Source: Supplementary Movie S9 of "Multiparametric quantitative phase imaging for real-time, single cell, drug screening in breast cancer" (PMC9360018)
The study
The authors use quantitative phase imaging (QPI), a label-free method that measures the phase shift of light through cells, to follow the dry mass of single cells or small clusters of three breast cancer lines (MCF-7, BT-474, MDA-MB-231) during drug exposure.

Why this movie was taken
It is one of several single-object examples of drug treatment, to be compared with solvent (DMSO) controls. It shows one cluster of MCF-7 cells, an oestrogen receptor-positive line, in 20 µM fulvestrant. There is no stain: colour is mass per area, from dark blue (0) to dark red (2.5 pg/µm²), as on the colour bar. The red line is the automatically segmented boundary used to calculate mass. Single panel, 10× objective; cells were imaged every 20 min in a 37 °C, 5% CO2 incubator. Drug was added 3 h before imaging began. The printed clock runs from 00 h to 62 h. Scale bar 20 µm.

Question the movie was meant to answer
How, if at all, do the mass, its distribution and the shape of this cluster change over time in the drug?

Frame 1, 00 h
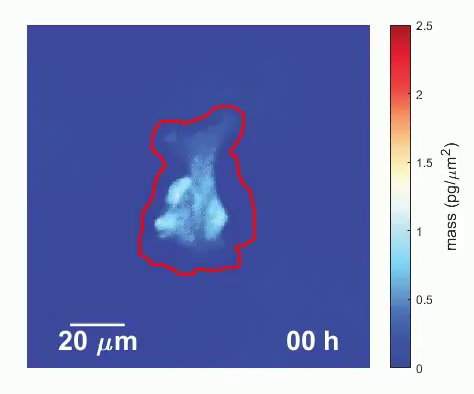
MCF-7 cells are breast epithelial cancer cells whose growth depends heavily on oestrogen receptor alpha. Ligand-bound receptor drives genes such as MYC and cyclin D1, which support biosynthesis and passage from G1 into S phase, so a healthy cluster should gain dry mass, mostly protein, and divide. Fulvestrant binds the receptor, blocks its activity and sends it to the proteasome; in other work at 100 nM the receptor falls to roughly 35–60% within 6 h, and a week's exposure kills most MCF-7 cells (PMC3617152). Antiestrogens also hold cells in G0/G1 (PMC2882356). However, 20 µM is far above the nanomolar doses that act on the receptor, so off-target toxicity is possible.

After 3 h in drug, the cluster is still attached and spread. It holds its mass in three compact lobes of roughly 0.8–1 pg/µm², probably thick cell bodies or perinuclear regions, joined by a less dense column of cytoplasm. This column thins at one end into a forked, low-mass protrusion, probably a lamella gripping the substrate. Without membrane or nuclear labels I cannot count the cells; it may be only one or a few. No rounding or fragmentation is evident, but with no pre-drug frame, this uneven distribution cannot be attributed to fulvestrant. The segmented boundary includes a wide near-zero margin, so its area overstates cell spreading.

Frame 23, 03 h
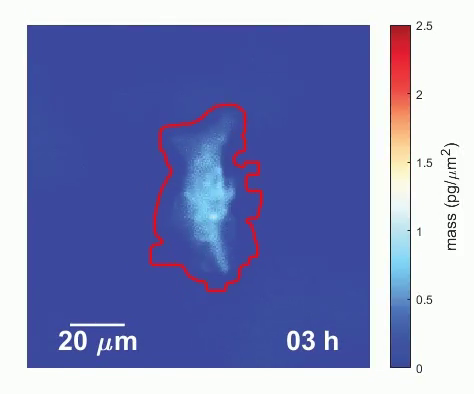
The cell mass is being reorganised at its edge rather than dying: most of the visible mass gathers into one central body and draws into a spindle. The dense lobes seen at 0 h are transient. Within the first hour they shift to new sites along the edge and then fade, and smaller ones appear briefly at the forked end and, around 2 h, off one flank, before they too disappear. That turnover suits large membrane ruffles or blebs, driven by actin and cortical contraction, better than the cell bodies or perinuclear regions I proposed earlier. The flank lobe looked detached, so it may have been a passing fragment, or a ruffle on a lamella too thin to register, in which case the near-zero margin is not all empty.

By this frame a slender process about 12 µm long extends opposite the persistent fork, probably a new protrusion or a retraction fibre. One central body does not settle whether this is a single cell or two cells pressed together. The mass is clearly redistributed, while the total stays within about 400–450 pg, so no gain or loss can be claimed yet, nor a drug effect without a control.

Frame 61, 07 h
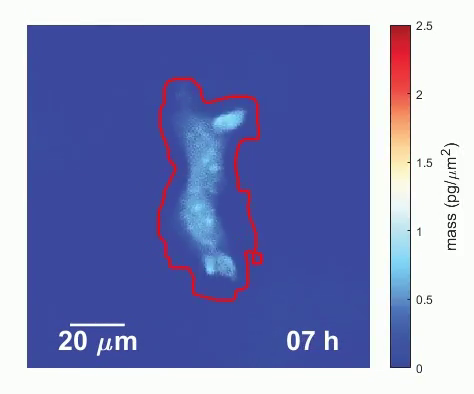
The cell now stretches and flattens along its long axis while its protrusive activity concentrates at the two ends. Soon after 3 h its central body is still compact, near 0.9 pg/µm². By 5 h that mass has spread into a longer, thinner column of about 0.5–0.6, which then narrows at a waist by 6–7 h. Opposing traction from adhesions at both ends would explain this shape.

Dense lobes form and collapse within an hour or so, first at the end that carried the slender process, then at one arm of the fork, and at 7 h at the other arm and the opposite end. Their return to the same tips, with a faint gap before the body, favours actin ruffles folding up from very thin lamellae over the passing fragment I suggested.

The waist reopens the possibility of two cells, but no mitotic rounding precedes it, so division is unlikely. Lower central density reflects thinning, and does not establish mass loss; the cell looks motile and alive after 10 h in drug.

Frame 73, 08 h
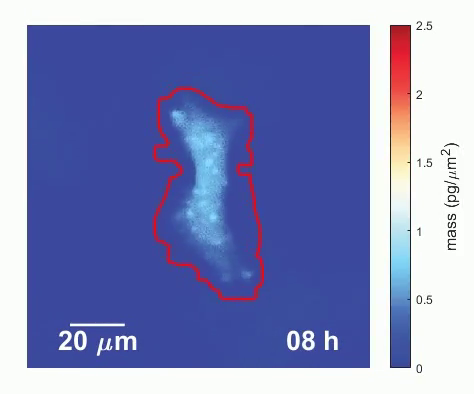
The object pulls its large edge folds back and thickens its central body again, another round of the spread-and-gather cycle. The two big end lobes present at 7 h shrink first. A short-lived lobe then forms on one flank, and smaller ones follow at the other fork arm, leaving only small remnants by 8 h. Meanwhile the central column rises from about 0.5–0.6 to roughly 0.6–0.7 pg/µm². Cortical actomyosin contraction probably draws cytoplasm inward, so this need not mean growth.

Where the fork's large lobe collapsed, a faint wedge of cytoplasm runs continuously from the body to the tip. This is good support for ruffles on a thin lamella rather than loose fragments.

Small dense spots now stand out, and they sit in two groups, one on each side of the waist and roughly 20 µm apart. They stay in place from step to step while the edges change, so they are probably nucleoli in two nuclei, which favours two joined cells over one. A binucleate cell, or lipid droplets, would look similar without a nuclear label, and the spots cannot be tied to fulvestrant. The waist stays dense and does not pinch, so no division is under way.

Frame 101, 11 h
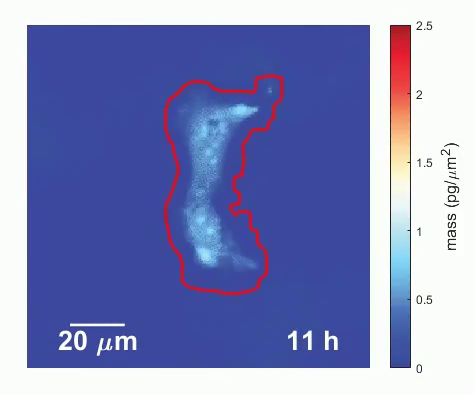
The cell keeps switching its protrusive effort between the fork arms while its body stretches again. A dense ruffle forms on one arm by 9 h, then collapses as the other arm builds one that persists to about 10 h. The opposite end next raises a fold above 1 pg/µm², and by 11 h that has subsided and the first arm reaches out as a tapered process. This alternation suggests competing, unstable lamellae, perhaps sharing a limited actin and membrane supply, with no stable front and little net travel.

The body curves and its waist thins to about 0.4–0.5 pg/µm², with no rounding or separation. This qualifies my note that the waist stays dense, so two cells remain possible.

Small low-mass holes appear near the fork from about 10 h. They may be macropinosomes, fluid-filled vesicles made when ruffles close, though drug-induced vacuoles are an alternative. A drifting particle now inside the boundary adds slightly to measured mass.

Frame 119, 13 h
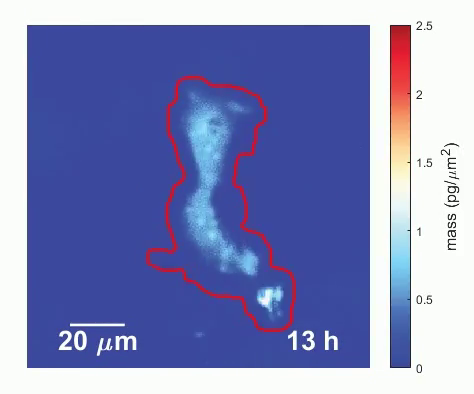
The cluster is behaving more and more like two cells pulling on each other. Its upper and lower bodies draw apart and the waist narrows from about 8 to 5 µm, while a thin bridge still joins them. Each body has its own dense spots and ruffles at its far end, so two motile cells sharing a junction now seems likelier than one stretched cell, although a single cell under opposing traction could look the same. Neither body rounds up. On either side of the bridge the two bodies hold nearly equal mass, roughly 250 pg each.

The low-mass holes multiply near the fork and appear along the opposite end around 12 to 13 h, where they mostly fade by this frame. Those short-lived ones, beside active ruffles, suit macropinosomes. The largest, in the upper body, has lasted for about two hours and is only fainter now, so a longer-lived vacuole is also possible. There is no sign of vacuoles filling the cells.

The dense clump beside the lower end drifted in from outside, so it is probably debris from elsewhere, not a piece shed by these cells. The boundary now includes it, so a jump in measured mass here would not be growth.

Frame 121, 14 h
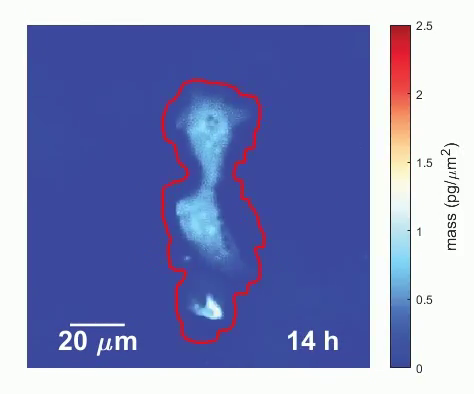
The lower body draws its thick cytoplasm back from its far end toward the bridge. The curved tail and dense terminal ruffle of 13 h are gone, leaving only a faint, tapering veil of cytoplasm, while the body broadens to about 0.6-0.8 pg/µm² and bulges on one flank beside the bridge. Actomyosin contraction probably pulled the cytoplasm in; the veil suggests a thin lamella is still spread there, so the tip need not have detached. This thickening is redistribution, not evidence of growth. The upper body does the opposite at its fork: the separate ruffle flattens into thin lamellae on both sides.

The bridge is still continuous at about 5 µm. With each body remodelling differently, two joined cells remain the better guess.

The low-mass hole with a dense centre persists in the upper body, which supports a longer-lived vacuole there.

The dense clump has moved about 20 µm and changed shape, which suits loose debris, and it still inflates the segmented mass.

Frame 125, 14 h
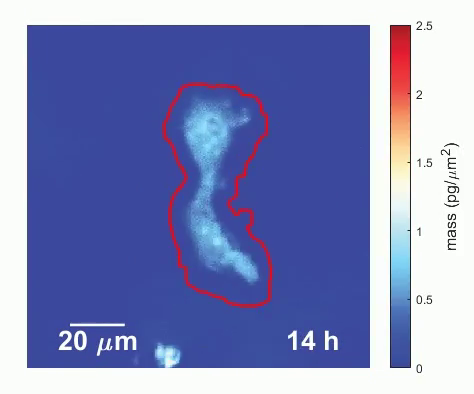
The lower body re-extends within one 20-min imaging step. Its flank bulge disappears, it lengthens into a curve, and a dense process about 12-15 µm long (roughly 0.7 pg/µm²) now lies where the faint veil tapered away. The veil was therefore probably a thin lamella still holding the substrate, which cytoplasm refilled or which folded up on itself: the thick cytoplasm had withdrawn, but the adhesions may have survived. The speed points to actomyosin-driven redistribution rather than growth.

The upper body partly reverses too: one fork lamella draws in and the other gathers into a small, patchy ruffle. Its low-mass hole persists, so a longer-lived vacuole remains plausible. The bridge stays continuous, without pinching.

The dense clump has drifted over 20 µm away and outside the boundary, confirming it was loose; a drop in measured mass now would not mean the cells lost any.

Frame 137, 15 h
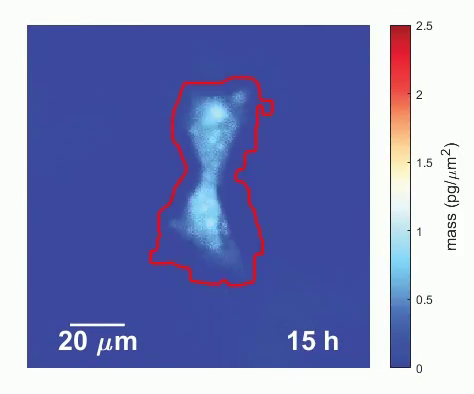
The lower body runs another spread-and-gather cycle, ending with its thick cytoplasm packed against the bridge. It first raises a dense fold at its far end (about 1 pg/µm²), splits into two prongs as that fold collapses, then builds a second dense ruffle on the original side. Finally it shortens by roughly 12 µm and thickens to about 0.7–0.9 pg/µm². A faint fan of cytoplasm still spans both former prong sites, supporting my view that thin, adherent lamellae outlast the withdrawal. Actomyosin contraction probably drives this, with no need for mass gain.

The upper body flattens its fork into a thin lamella, folds it into a transverse ruffle, then gathers too, with a new dense patch near that end. The patch lies where the low-mass hole was, so the hole may be covered rather than gone, and its lifetime stays open.

Two compact bodies either side of a continuous 5–6 µm bridge suit joined cells, though one cell remains possible. Neither shows sustained rounding or fragmentation, so the system remains motile after about 18 h in drug.

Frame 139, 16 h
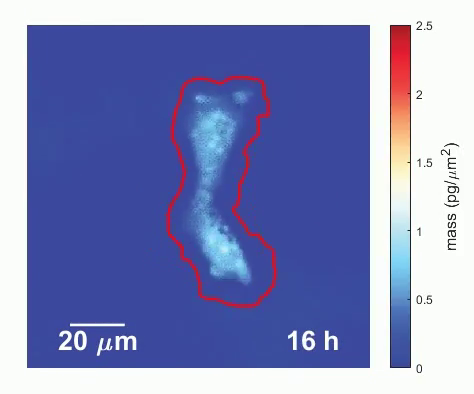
The lower body re-extends along the thin fan of cytoplasm it left behind, so the adhesions under that fan probably held and guided the thick cytoplasm back out. Within one 20-min imaging step its far tip reaches the end of the old fan, the opposite side prong withdraws, and its brightest spot moves about 11 µm away from the bridge. If this is the same spot, much of the body, probably including its nucleus, shifted as a unit, pulled by traction at the tip. The spots in the upper body hardly move meanwhile, which supports two cells. The bridge end thins to about 0.4–0.5 pg/µm² but stays continuous.

The upper body loses its dense patch, raises a second small ruffle on the other fork arm, and shows its ringed low-mass hole again in the old place. The patch had therefore probably only covered it, and a lasting vacuole fits better than a macropinosome there. Small holes also line the lower body's inner flank; beside a recently active edge these may be macropinosomes or gaps between folds. Peak density falls as cytoplasm spreads, which does not establish mass loss.

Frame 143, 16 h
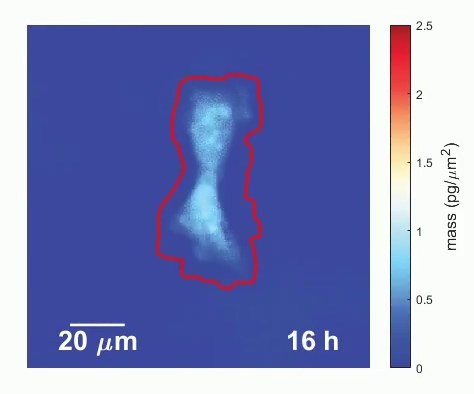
The lower body contracts again, pulling its thick cytoplasm back against the bridge within a single 20-min imaging step. Its dense centre shifts roughly 15 µm toward the upper body, filling what was a thin neck, and now reads about 0.7–0.8 pg/µm². Behind it, the old tip persists as a faint, tapering fan, while a short prong with a thin veil appears on the opposite flank. Actomyosin tension probably drives this over lamellae that stay adherent, and the new prong may be the next extension site.

The upper body barely moves. Its two fork ruffles collapse, leaving a faint lamella on one side. Such independent behaviour across a continuous, narrow constriction favours two joined cells, without excluding one.

The small holes on the lower body's flank shrink with the contraction, so transient macropinosomes or gaps between folds remain likelier there than lasting vacuoles. Its bright spot is still visible in the thickened cytoplasm and has come back about 9 µm toward the bridge, so the body, and probably its nucleus, swings out and back largely as a unit.

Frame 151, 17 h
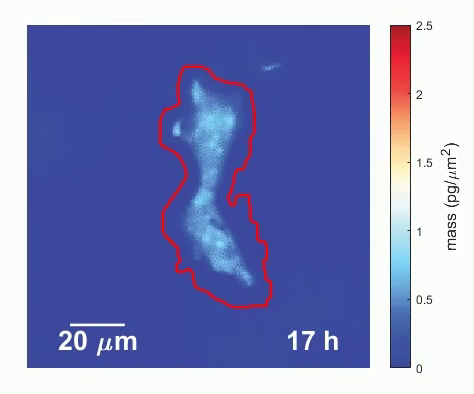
The lower body goes through another extend-gather-extend cycle, with two prongs competing for its cytoplasm. In the first 20-min step, it splits into an extension along the old fan and a dense side lobe where the short prong was. Cytoplasm then packs toward the bridge while the lobe shrinks to a stalked knob. By 17 h the knob is gone and a tapered tip reaches several µm past the old fan. My guess that the prong would be the next extension site was therefore only briefly right: the adherent fan probably gave better traction.

The bright spot moves out about 6 µm in that first step, then holds within about 3 µm as cytoplasm moves around it. So the spot, probably in the nucleus, follows the larger swings of the body but not every change at its edge. A low-mass gap persists on the inner flank, bordered at one stage by a thin strand, so a space between folds now seems likelier there than a macropinosome.

The upper body thickens one fork process and shows a small separate flank patch, probably a ruffle, though debris is possible. The continuous bridge and steady total suggest redistribution, with no clear sign of death or mass loss.

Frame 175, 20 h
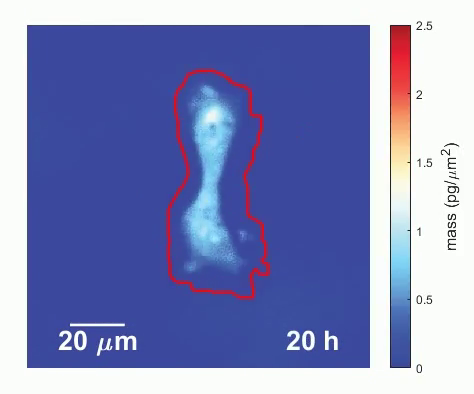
The two bodies straighten into a compact dumbbell, as the upper one gives up its fork and both draw their cytoplasm in. The upper body becomes a teardrop with a dense cap of about 1.0–1.2 pg/µm². The cap forms near 17 h, disappears by 18 h, returns by 19 h, goes again within 20 min and is back at 20 h. Such flicker suits a ruffle folding back over the thin lamella still at that end; mitotic rounding is unlikely while the body stays elongated.

The lower body raises a dense flank lobe, withdraws it, and builds another at its far end, which broadens into a two-cornered edge. Its long tip then retracts by about 8 µm, so my claim that the old fan gives better traction no longer holds.

The bridge remains continuous at about 5–6 µm, and its density rises to roughly 0.6–0.7. Shortening and thickening explain part of this, but the total also creeps up, from about 500 pg at 14–17 h to about 535 now, against about 430 in the first two hours. That suggests modest growth in drug, although thin lamellae that escape detection and later thicken would add to it. After about 23 h in drug, the cells remain motile, with no visible division or fragmentation.

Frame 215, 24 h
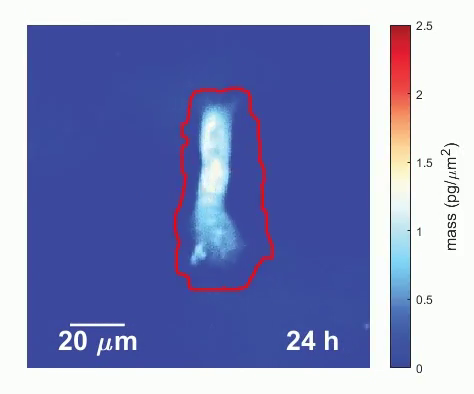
The cells are pulling inward along a single axis and packing their cytoplasm into the old bridge, turning the dumbbell into a thick rod with a fanned lower end. The bridge stays about 6–7 µm wide with a small dense patch until just before 21 h, then widens to nearly 10 µm in one 20-min step while its density rises from about 0.65 to 0.9 pg/µm². It narrows briefly to about 8 µm near 22 h and then keeps thickening to 10 µm or more, with about 1.2–1.3 pg/µm² in the middle. Over the same period the upper body narrows from about 14 to 10 µm, and overall length falls by roughly 8–9 µm.

This concentration lasts for hours, unlike the ruffles, so it is probably sustained actomyosin contraction, a nucleus moving in, or two cells sliding over each other at their junction. The filled bridge hides the boundary between the bodies, but does not argue strongly for one cell.

The upper end raises a side ruffle near 22–23 h, then goes quiet; the lower end keeps ruffling and switches corners. The smaller footprint accounts for most of the higher density, while the total rises slightly to about 600 pg. No rounding or fragmentation suggests mitosis or death.

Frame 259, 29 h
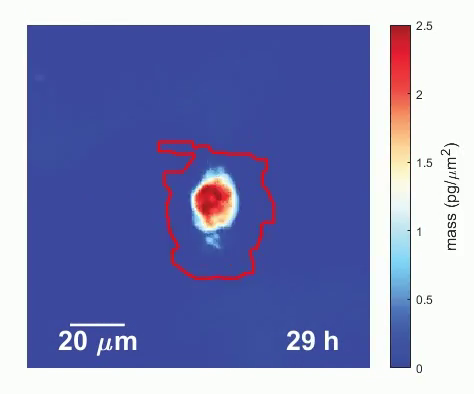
The cluster gives up its elongated shape and rounds into a single dense ball. From 24 to 28 h it slowly shortens from about 59 to 50 µm and packs cytoplasm into its upper half, which resolves into two dense lobes of about 1.6 and 1.4 pg/µm², with a notch between them in the last image before the ball. The lower end keeps ruffling and a flank ruffle comes and goes near 26 h. Then, within one 20-min imaging step, it collapses to roughly 17 by 23 µm with a core at the top of the scale. Rounding needs adhesion release and a cortical contraction stronger than the earlier gather cycles. The total, steady near 600 pg since 22 h, is about 570 just before and 550 in the ball, so this is thickening, not growth.

Mitotic entry and toxic rounding before death both fit. Division after 32 h in drug would mean incomplete G1 arrest; splitting, blebbing or persistence of the ball should separate them. The two lobes just before the collapse make two cells contracting against each other likelier than one cell entering mitosis, though a single cell remains possible. The small lower patch is probably a retraction remnant or bleb.

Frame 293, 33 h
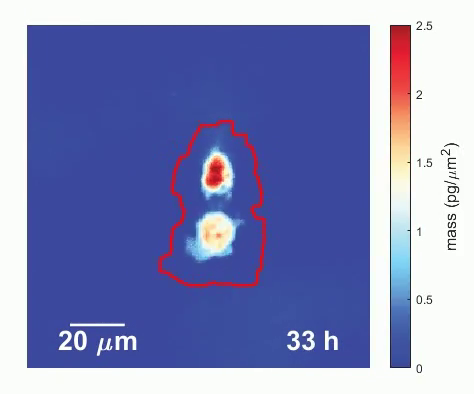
The ball comes apart into two bodies, probably two cells separating after a shared contraction rather than a fresh division. It lasts for only one 20-min image: in the next, the dense core draws out toward the upper end and falls to about 2.1 pg/µm² while the lower end flattens, and by 30 h there are two bodies of about 320 and 280 pg. One cell dividing would also give two similar masses. However, the halves of the earlier dumbbell already held about 260 and 245 pg, two lobes preceded the ball, and no pair of equally compact daughters appears. In the study's DMSO control, dividing MCF-7 cells show paired dense daughters that flatten again within about 2 h. With 20-min steps, division cannot be excluded.

The two bodies differ from the start. The lower one is already spread at about 1.2 pg/µm² by 30 h, sends out thin side processes around 31 h, then gathers to about 1.5 while ruffling. The upper one is compact, saturates the scale at its core and hardly changes outline, which fits slow respreading, arrest or early death.

Their broad contact narrows from 31 to 32 h and leaves faint remnants by 33 h, as if a junction or thin bridge were being pulled apart.

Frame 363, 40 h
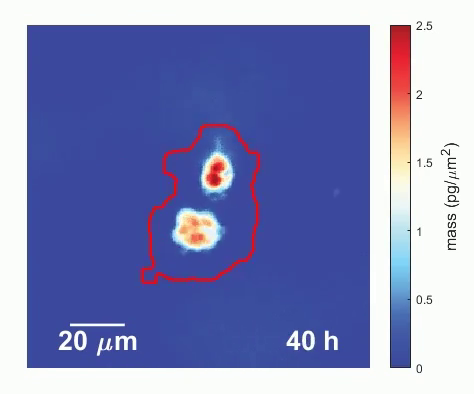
The two cells now diverge: the upper one is nearly inert, while the lower stays active but fails to respread. For seven hours the upper cell holds its compact shape, position and two dense cores above 2 pg/µm²; a low-mass notch cuts into its flank by 37 h and persists, and a fixed thin spike, probably a retraction fibre, still tethers it. Slow respreading now looks less likely than prolonged arrest or death, although it has not fragmented or lost obvious mass.

The lower cell extends and withdraws ruffles, swings between roughly 1.5 and 2 pg/µm² as it spreads and contracts, then crawls about 7–8 µm sideways relative to its neighbour between 36 and 40 h, becoming lobed by 40 h. A round low-mass spot at 37–39 h is probably a vacuole. Its mass rises from about 280 pg at 30 h to about 320, so it may still be growing; the upper cell reads slightly lower, but its core saturates the scale, so that is less certain.

No bridge is visible. In the DMSO control, MCF-7 cells that round up respread within about 2 h, so weakened adhesion or toxicity is plausible, but one cluster cannot prove it.

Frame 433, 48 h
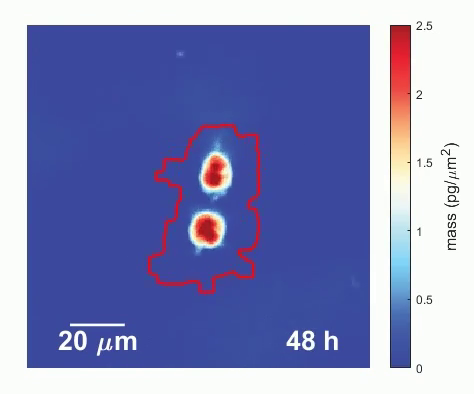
The lower cell gives up its ruffling and lobed shape and rounds up, so the two cells now converge on the same compact, nearly inert state. Between 40 and 42 h it shrinks from about 18 by 15 µm to a ball of 13–14 µm, its core rising above 2.2 pg/µm². A flank notch closes by 43 h, and the cell then barely changes through 48 h. Adhesion loss with cortical contraction probably drove this. Its mass reads about 320 pg before rounding and about 275 by 47 h, but the core now exceeds the colour scale, so this need not be a real loss.

Mitosis is unlikely, because the ball persists for over five hours without splitting. Arrest, toxicity or early death fits better, though no blebbing or fragmentation appears. The high density argues against lysis, which would release protein.

The upper cell stays tethered by its spike, and its notch becomes shallower. The divergence I described at 40 h was therefore mostly a delay.

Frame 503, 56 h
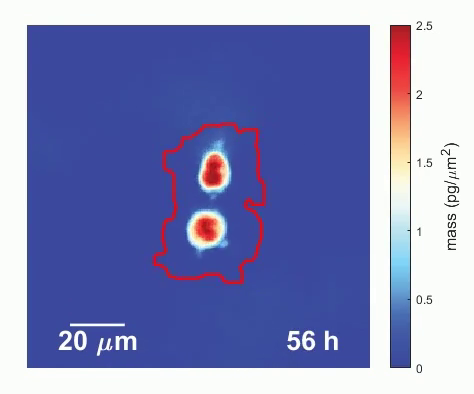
Both cells stay compact and almost inert for another eight hours, now about 59 h into drug, with neither respreading nor dividing. The upper cell keeps its place, its dense core and its spike, so a residual attachment or retraction fibre still seems to hold it; its flank notch fills in by 56 h. Both cells shrink and recover together in single images several times, most strongly near 51 and 52 h. Their masses rise and fall in step, which means focus or phase noise rather than real mass loss; averaged out, each holds steady near 250–260 pg.

The lower cell is the only one to change otherwise: after 53 h it broadens by about 6% relative to its neighbour while its mean density falls by roughly a tenth and its saturated core shrinks. The same mass spread over a larger area suggests slight cortical relaxation, flattening or water uptake rather than protein leakage. A small knob on its flank at 55–56 h could be a bleb, a new protrusion or debris.

Such long quiescence makes lasting arrest or death likelier than delayed respreading. Without fragmentation, clear mass loss or a viability marker, dormant and dead cells cannot be told apart.

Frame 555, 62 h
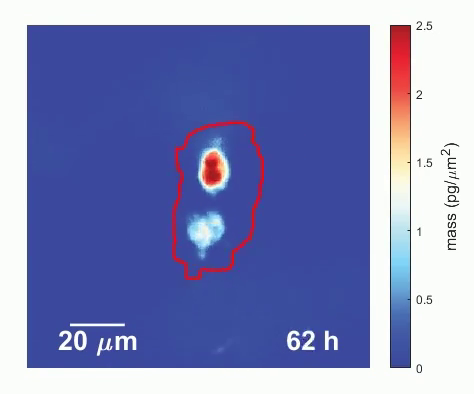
The lower cell dies by losing its contents: its plasma membrane has probably failed, letting soluble protein leak out. By 58 h it swells slightly, to about 10% wider than its neighbour, with a pale, low-density zone on the side facing that cell, probably a bleb or a watery rim. Its core then falls from about 2.3 pg/µm² at 57 h to roughly 1.5 at 60 h, and by 61 h only a patchy, notched remnant near 1 pg/µm² remains, changing little by 62 h. As the footprint shrinks below its starting size, this cannot be respreading; its mass falls by half, from about 255 to 130 pg, most of it between 57.5 and 59 h.

Swelling before leakage suggests lytic death, either primary or secondary to apoptosis; in other phase-imaging work rounded apoptotic cells later crack with a steep mass loss, while primary lysis swells without detaching (PMC6994697). The slight broadening after 53 h, which I called relaxation, may have been its prelude.

The upper cell stays dense and tethered, so focus drift cannot explain the loss; its viability remains unknown. Death about 60 h into drug fits delayed toxicity, but one cell cannot prove it.

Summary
MCF-7 growth and G1 progression normally depend on oestrogen receptor, which fulvestrant blocks and degrades. Within that setting, actin-driven protrusion, adhesion and actomyosin contraction move the cluster's mass around. From 0 to about 20 h it ruffled at both ends and repeatedly spread and gathered, with little net travel. Two separate groups of dense spots, probably nucleoli, and a dumbbell with halves of roughly 250 pg each suggest two joined cells. From 21 to 28 h the cluster shortened and thickened, and near 29 h it was one dense ball for a single 20-min image. By 30 h there were two bodies again, which separated by 33 h. This was probably two cells contracting together and then coming apart; one cell dividing is the alternative. The upper cell stayed compact and almost inert from then on. The lower one ruffled, rounded by 42 h, stayed quiet, broadened slightly after 53 h, swelled by 58 h and then lost half its mass. At 62 h it was a depleted remnant, probably dead, beside a dense neighbour of unknown viability.

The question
Mass, its distribution and shape all change. The cluster is spread and motile, mostly below about 1 pg/µm² (0–16 h), then one dense ball above 2 (29 h), then two compact bodies, one depleted (62 h). Total mass rises from about 430 pg in the first two hours to about 600 by 22–24 h, a gain of some 40%, and then stops rising. Late on, each compact cell reads about 255 pg until the lower one falls to about 130 between 57 and 61 h. Thin lamellae may escape detection early, debris entered the boundary near 13 h, and the dense cores exceed the colour scale, so these are estimates. The paper's DMSO example of an MCF-7 cluster doubles its mass in about 24 h, divides twice and respreads after each division. Slower growth and failed respreading here fit a drug effect, but with one cluster of each kind they do not prove it.

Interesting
First, growth continued for most of a day in drug before it stopped. In other work, MCF-7 clusters given 1 µM fulvestrant with oestradiol also keep growing but slow down after about one doubling of mass (PMC3928317). I am fairly confident of the gain, less of its size. More clusters, nanomolar doses and a receptor-level readout would test whether the stop follows receptor loss.

Second, the ball at 29 h: I favour two cells rounding together, because two dense lobes preceded it and one body was spread and the other compact straight after, without the paired dense daughters seen in the control. Neither cell respread lastingly. A nuclear label or FUCCI reporter with faster imaging would settle division against shared contraction, and paxillin and DNA-damage markers, with receptor-negative MDA-MB-231 cells at the same dose, would test weakened adhesion and off-target toxicity.

Third, the lower cell swelled slightly before losing half its mass, while its neighbour kept its density. This suggests membrane failure, either primary lysis or secondary to apoptosis; I am confident of the loss, moderately of leakage. Propidium iodide and annexin V with an executioner-caspase readout (MCF-7 lack caspase-3, PMC2376174), plus caspase inhibition, would distinguish the routes and show whether the neighbour is alive.

